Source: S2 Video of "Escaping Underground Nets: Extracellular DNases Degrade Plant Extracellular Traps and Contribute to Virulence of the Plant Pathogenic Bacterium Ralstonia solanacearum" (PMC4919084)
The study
The authors mix the soil-borne bacterial wilt pathogen Ralstonia solanacearum with root border cells, the loosely attached cells that cover plant root tips and produce a matrix of protein, polysaccharide and DNA. They compare wild-type bacteria with mutants lacking one or both of two putative secreted DNases, NucA and NucB.

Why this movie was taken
It is the late time point for the wild-type strain GMI1000, one of a set of movies that also covers wild type just after mixing and the double nuclease mutant with or without added purified enzyme. About 10,000 border cells from 2-day-old pea seedlings were incubated with 10^7 bacteria and filmed 24 h after inoculation. Light microscopy at 400X (Leica DM LB, Dino AM-4023XC camera), single panel; no fluorescent marker is described, so the colour tints report nothing. The paper's suspension contains large plant border cells and much smaller bacteria. Frame interval, real duration and scale bar are not given.

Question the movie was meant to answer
24 h after mixing, how do the wild-type bacteria behave around the border cells, and do they move or stay in place?

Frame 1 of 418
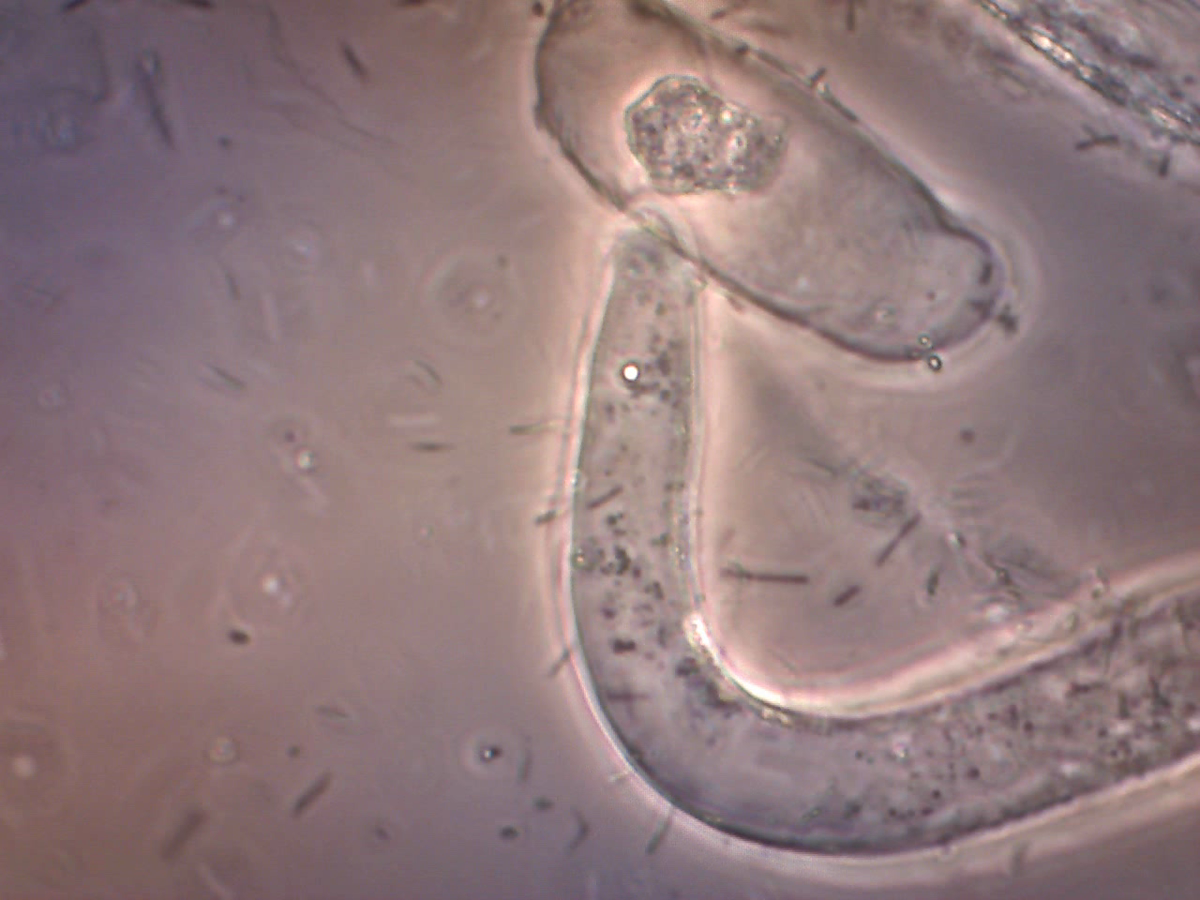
The system pairs pea root border cells with the bacterial wilt pathogen *Ralstonia solanacearum*. Border cells detach from the root cap and secrete a matrix of protein, polysaccharide and DNA, which is thought to hold microbes away from the root tip, much as neutrophil extracellular traps do in animals. A bacterium that secretes DNases could cut the DNA strands and free itself. These wild-type cells carry both putative enzymes, NucA and NucB, so the test is whether they are still held 24 h after mixing or can move.

The border cells are in different states. The curved, elongated one keeps granular contents spread along its length, while its neighbour's protoplast has shrunk into a granular clump well away from the wall. That neighbour is probably dead or severely plasmolysed, though nothing here shows that the bacteria caused it.

Small rods are scattered through the medium rather than packed into a sheath around the border cells. A few touch the walls, some projecting outward as if attached by one pole, and others overlie the curved cell, so they could be on its surface or inside it. The matrix has too little contrast to be seen directly, and one frame cannot separate trapped rods from swimming ones; displacement in later frames will.

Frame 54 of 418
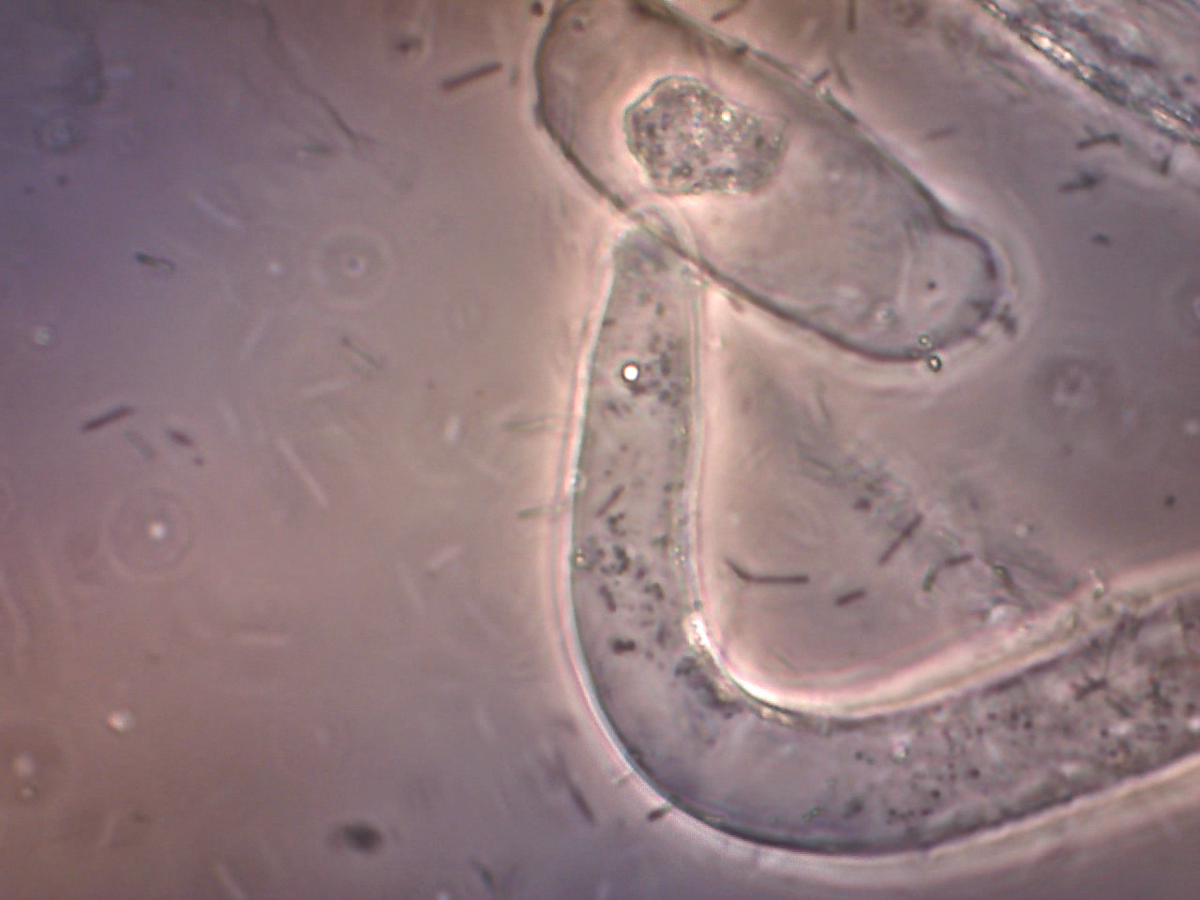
The bacteria behave as two populations: most rods in the open medium are free, while a minority near the border cells stays held. In the medium beside the curved cell, almost every rod has been replaced by others at new places and angles. Flow alone does not account for this, because rounded out-of-focus particles there drift slowly together in one direction while the rods turn over much faster. Many of these bacteria are therefore probably swimming, as *R. solanacearum* can with its flagella.

Some rods on the curved cell's outer wall keep their attachment points while tilting, which suggests a tether at one pole. In the crook of that cell, several rods also remain, including a joined pair that bends at its junction. Residual matrix or direct adhesion could hold them. One rod out in the medium stays put too, perhaps stuck to the glass.

The border cells themselves do not change. Mobility at 24 h fits nuclease release, but only the mutant comparison can test that.

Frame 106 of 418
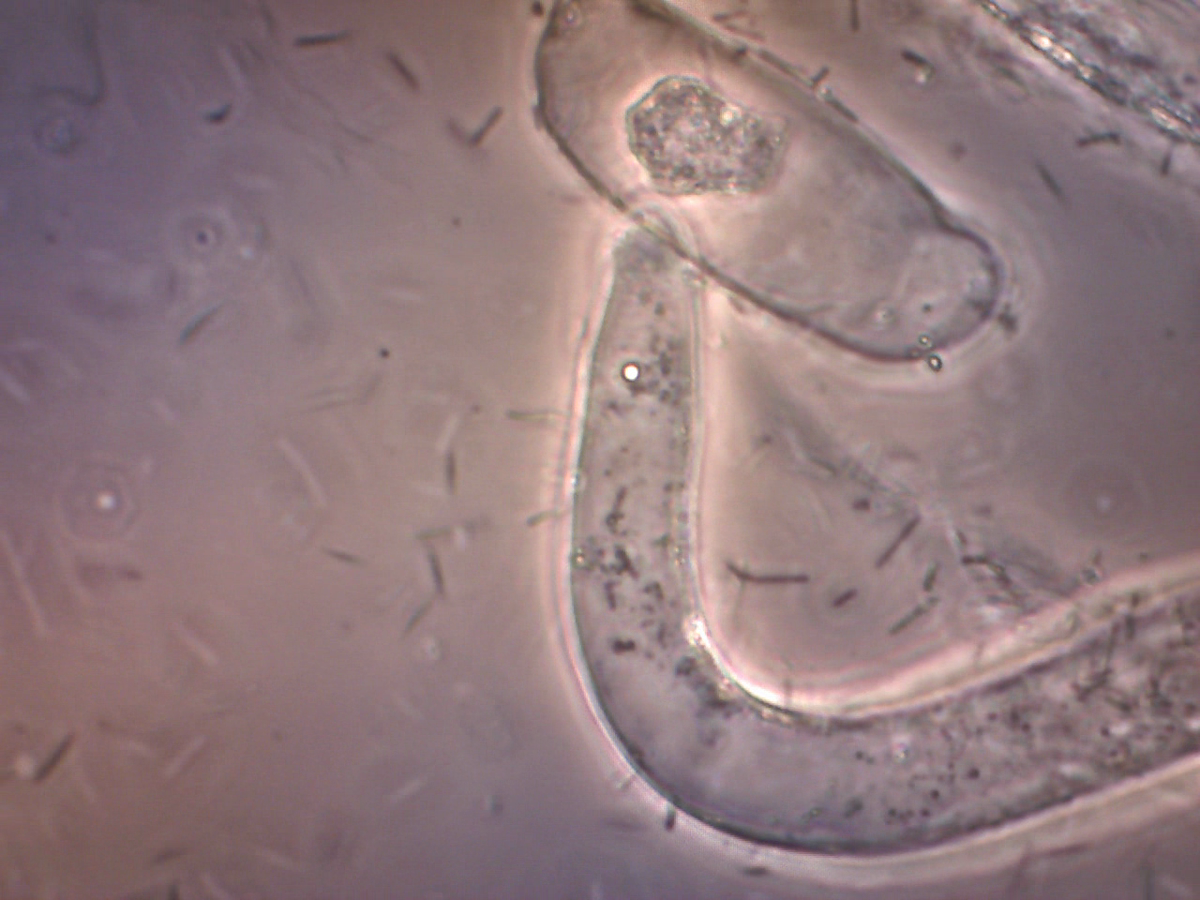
The bacteria still divide into a mobile majority and a held minority, and swimming can now be seen rather than inferred. In the medium beside the curved cell, one free rod runs in a straight line with its long axis along its path, covering about two body lengths between successive camera images while a ringed particle nearby hardly shifts. Drift does not do that. Flow is present as well but is slower and uneven: a dark clump travels several times farther than the ringed particle, probably because the current varies with depth.

The held bacteria pivot without leaving. A rod at the outer bend of the curved cell swings around its contact point, and others projecting from the wall keep their places, as expected for polar tethering. A dark rod overlying the middle of that cell swings early on from a slant to lie more nearly along the cell, then stays, so it too is probably fixed at one end. In the crook, the bent pair stays while nearby rods shift or are exchanged, so retention there is partial. They lie near a faint granular band, possibly residual matrix or just debris. The fixed, defocused rod in the medium stays put, supporting attachment to glass. The border cells keep their outlines, although granules in the neighbour's shrunken protoplast keep jostling.

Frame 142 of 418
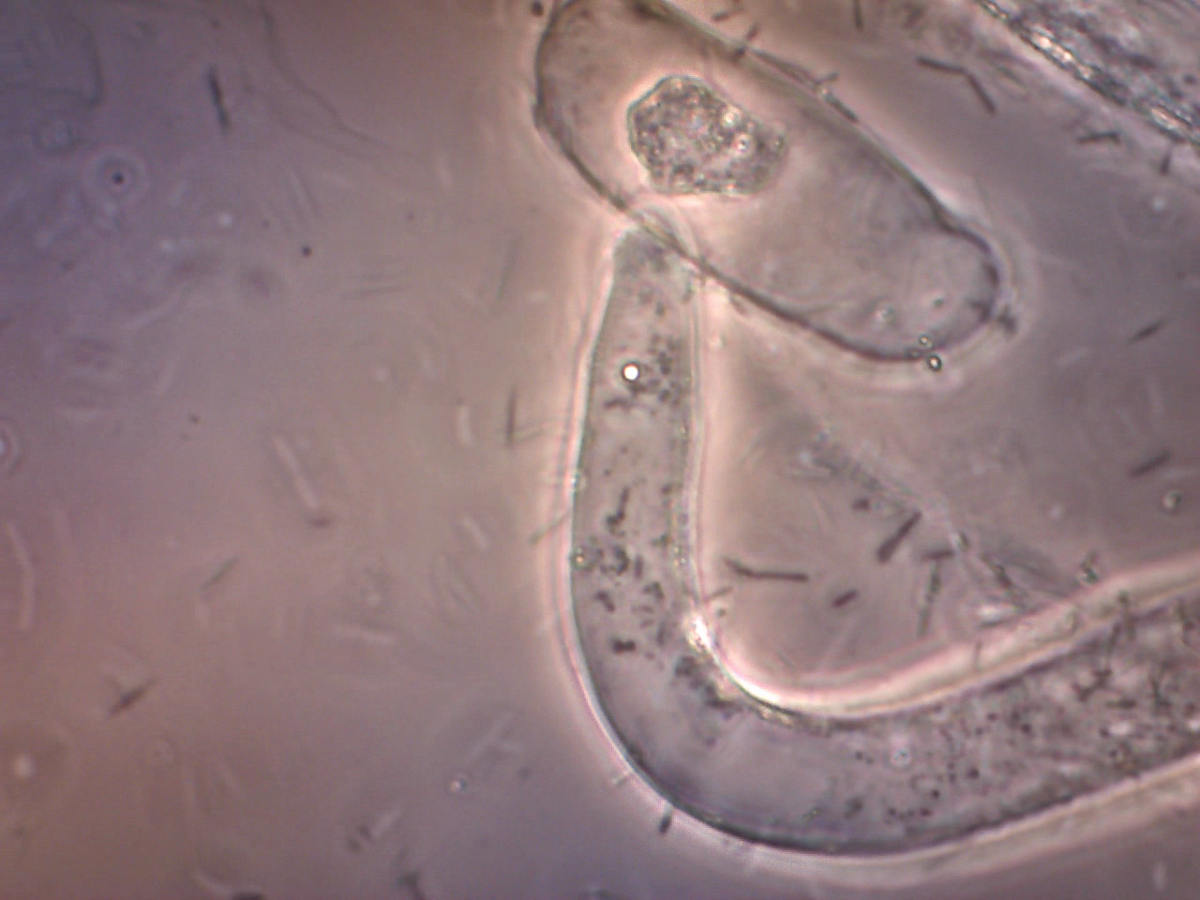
The free bacteria are probably swimming, and this interval strengthens that case. The tracer particles in the medium beside the curved cell, both ringed and dark, now creep the same way at comparable speeds, so the current there is slow and fairly even. Each time these particles advance less than a rod's length, nearly all the free rods have been replaced by others at new angles. Some free bacteria are bent, end-joined pairs, probably recently divided daughters not yet separated. If so, the population is growing, and the crook's bent pair need not owe its shape to being held.

Retention persists on both border cells: rods on the curved cell's outer wall and on its neighbour's wall tilt but keep their contact points. The crook keeps its bent pair and some rods, while those beside the granular band shift or are exchanged. A second defocused rod in the medium also stays put while tilting, so at least two are anchored there, perhaps to glass. The border cells do not visibly change.

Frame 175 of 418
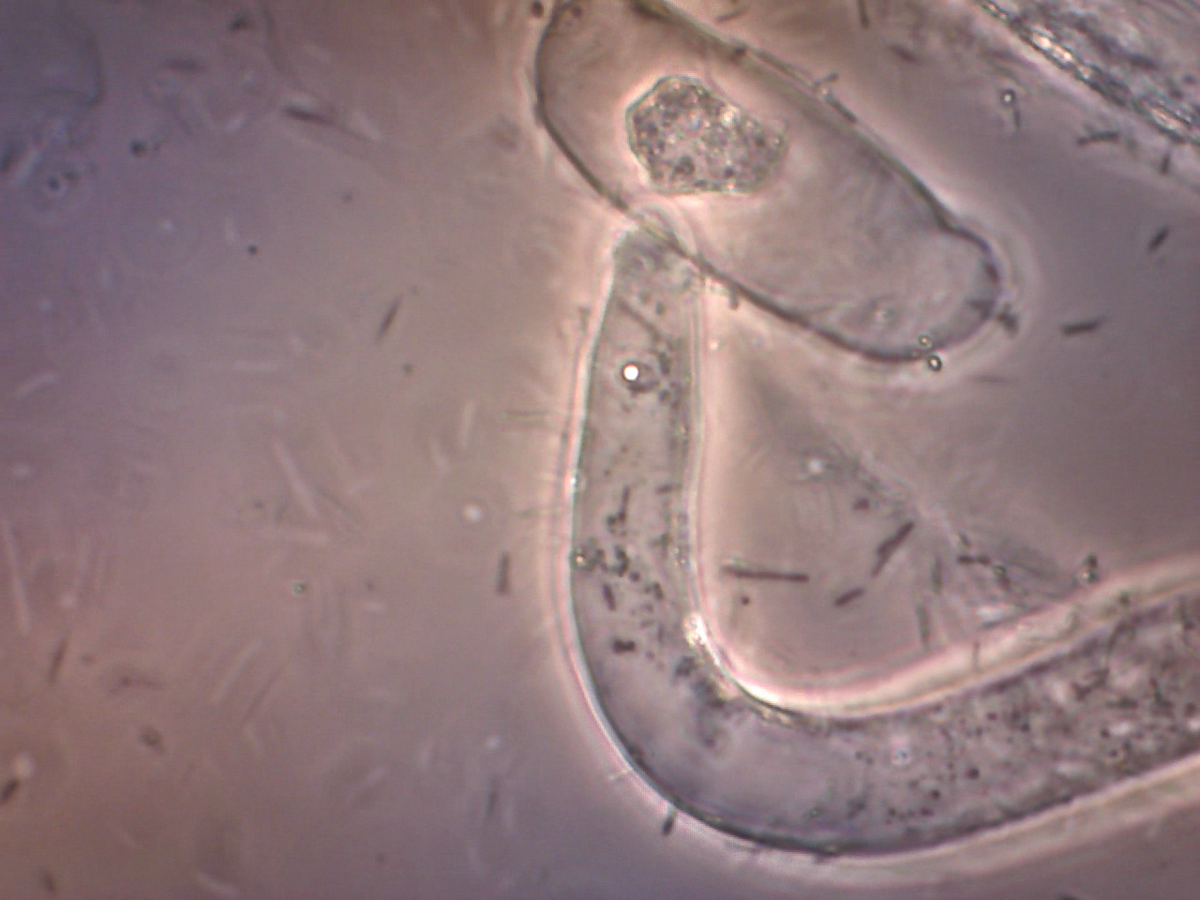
The same split holds, and bacteria overlying the curved border cell now show it as well. Dark rods midway along that cell keep their places, while others near its upper end come and go, including a long rod now lying beside the refractile granule, which has not moved. These mobile rods could be swimming over the wall or inside a dead cell; a single focal plane cannot tell which.

In the crook, the bent pair has straightened without leaving. It therefore has a flexible junction, as expected of incompletely separated daughters, and something still holds it. Nearby rods also stay and tilt, while another has joined the rod beside the granular band. On the outer wall, projecting rods continue to pivot at their contacts.

In the medium one rod swims: late in the interval it runs straight along its own long axis, more than a body length between successive camera images, while the tracer particles only creep. At least three defocused rods there remain fixed, so some attachment is independent of border cells.

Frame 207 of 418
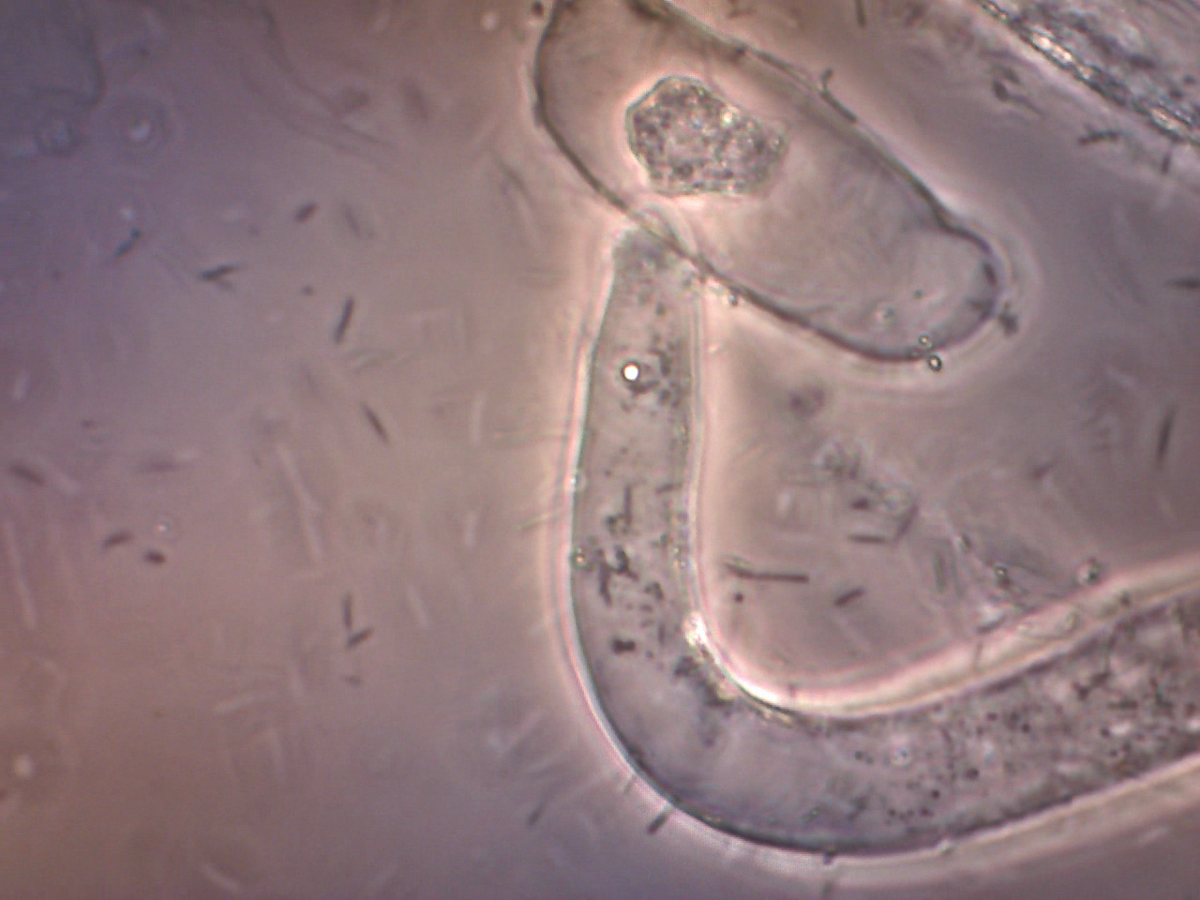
Retention in the crook of the curved cell is patchy: some bacteria stay anchored while others nearby turn, leave or are replaced. A dark rounded body enters below the neighbouring border cell and creeps steadily toward the curved cell, showing that a slow current reaches the crook. The joined pair closest to the inner wall does not travel with it, so something is holding that pair. Farther out, the rod that has stayed beside the granular band since the start had been joined end to end by newcomers, making a chain. The chain breaks abruptly, leaving one slanted rod at the original place. Other rods then meet it at an angle, one of them from the lower arm side, and it still holds on at the end of the interval. The upper band looks more granular and slightly displaced, so it may be loose material rather than a rigid strand, though focus could contribute.

The long rod near the curved cell's refractile granule has left, while rods midway along the cell remain. Wall-bound rods still pivot at their contacts. In the medium at least two rods swim straight, end-on along their paths and in different directions, one of them against the drift of the tracer particles. The border cells are unchanged.

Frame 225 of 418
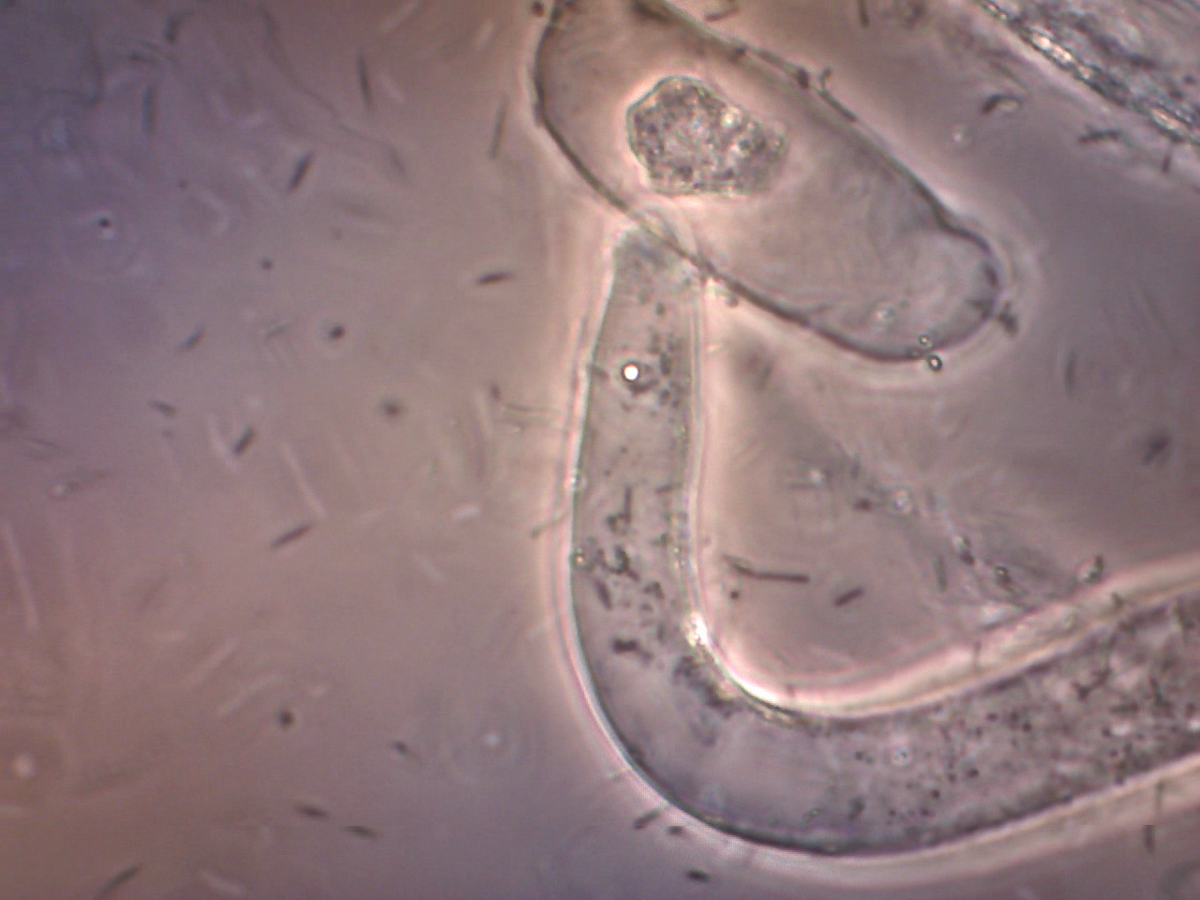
Swimming is unmistakable in this interval. Beside the curved cell, a free rod enters from far out in the medium and runs in one unbroken straight line toward the cells, pointing along its path and covering about one body length in each new camera image. It heads opposite to the creep of the tracer particles, so no current there can be carrying it.

A long-held bacterium is also released. The rod beside the granular band, in place since the start of the movie, leaves early in the interval, and so does the rod that had met it. Nothing shows what freed them. The band now looks like a diffuse oblique trail, and a ringed particle beside it stays put despite the current. A loose strand of residual matrix would fit, but focus or debris could explain it. The joined pair by the inner wall and its single neighbour stay in place while the dark rounded body creeps on past them.

Bacteria still arrive at the border cell surface too. One rod reaches the outer wall of the curved cell, level with the refractile granule, and then stays there pointing inward, either on the cell or at its edge. Mobility therefore does not mean that all adhesion has gone. The border cells do not change.

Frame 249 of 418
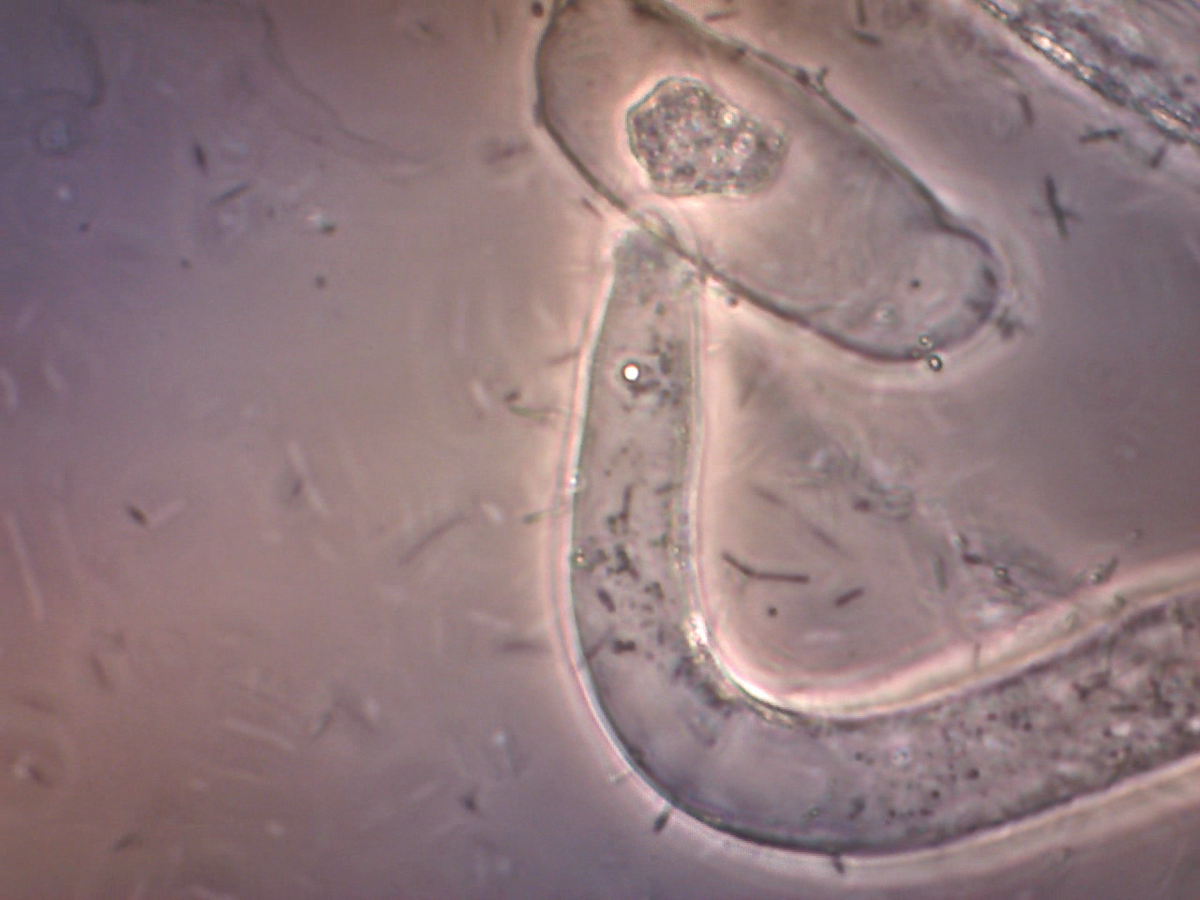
Attachment to the border cells is reversible and still continuing at 24 h. The rod that I described as captured beside the refractile granule soon leaves, so that contact was transient and did not establish lasting adhesion. A faint rod later lies outside the same stretch of wall and may be a different bacterium. On the underside of the curved cell, however, a rod appears at the wall early in this interval and keeps its place while free neighbours are exchanged. At the outer bend another projects from the wall and holds its contact, as expected of polar attachment. Wild-type bacteria therefore turn over at these walls, though some contacts last.

In the crook, the joined pair stays, its outer arm now more sharply angled, and the single rod beside it has not moved. The granular band persists and looks more clumped, with new rods nearby, so it may trap some bacteria, though a focus shift could sharpen it. Free rods elsewhere keep being replaced; the border cells do not change.

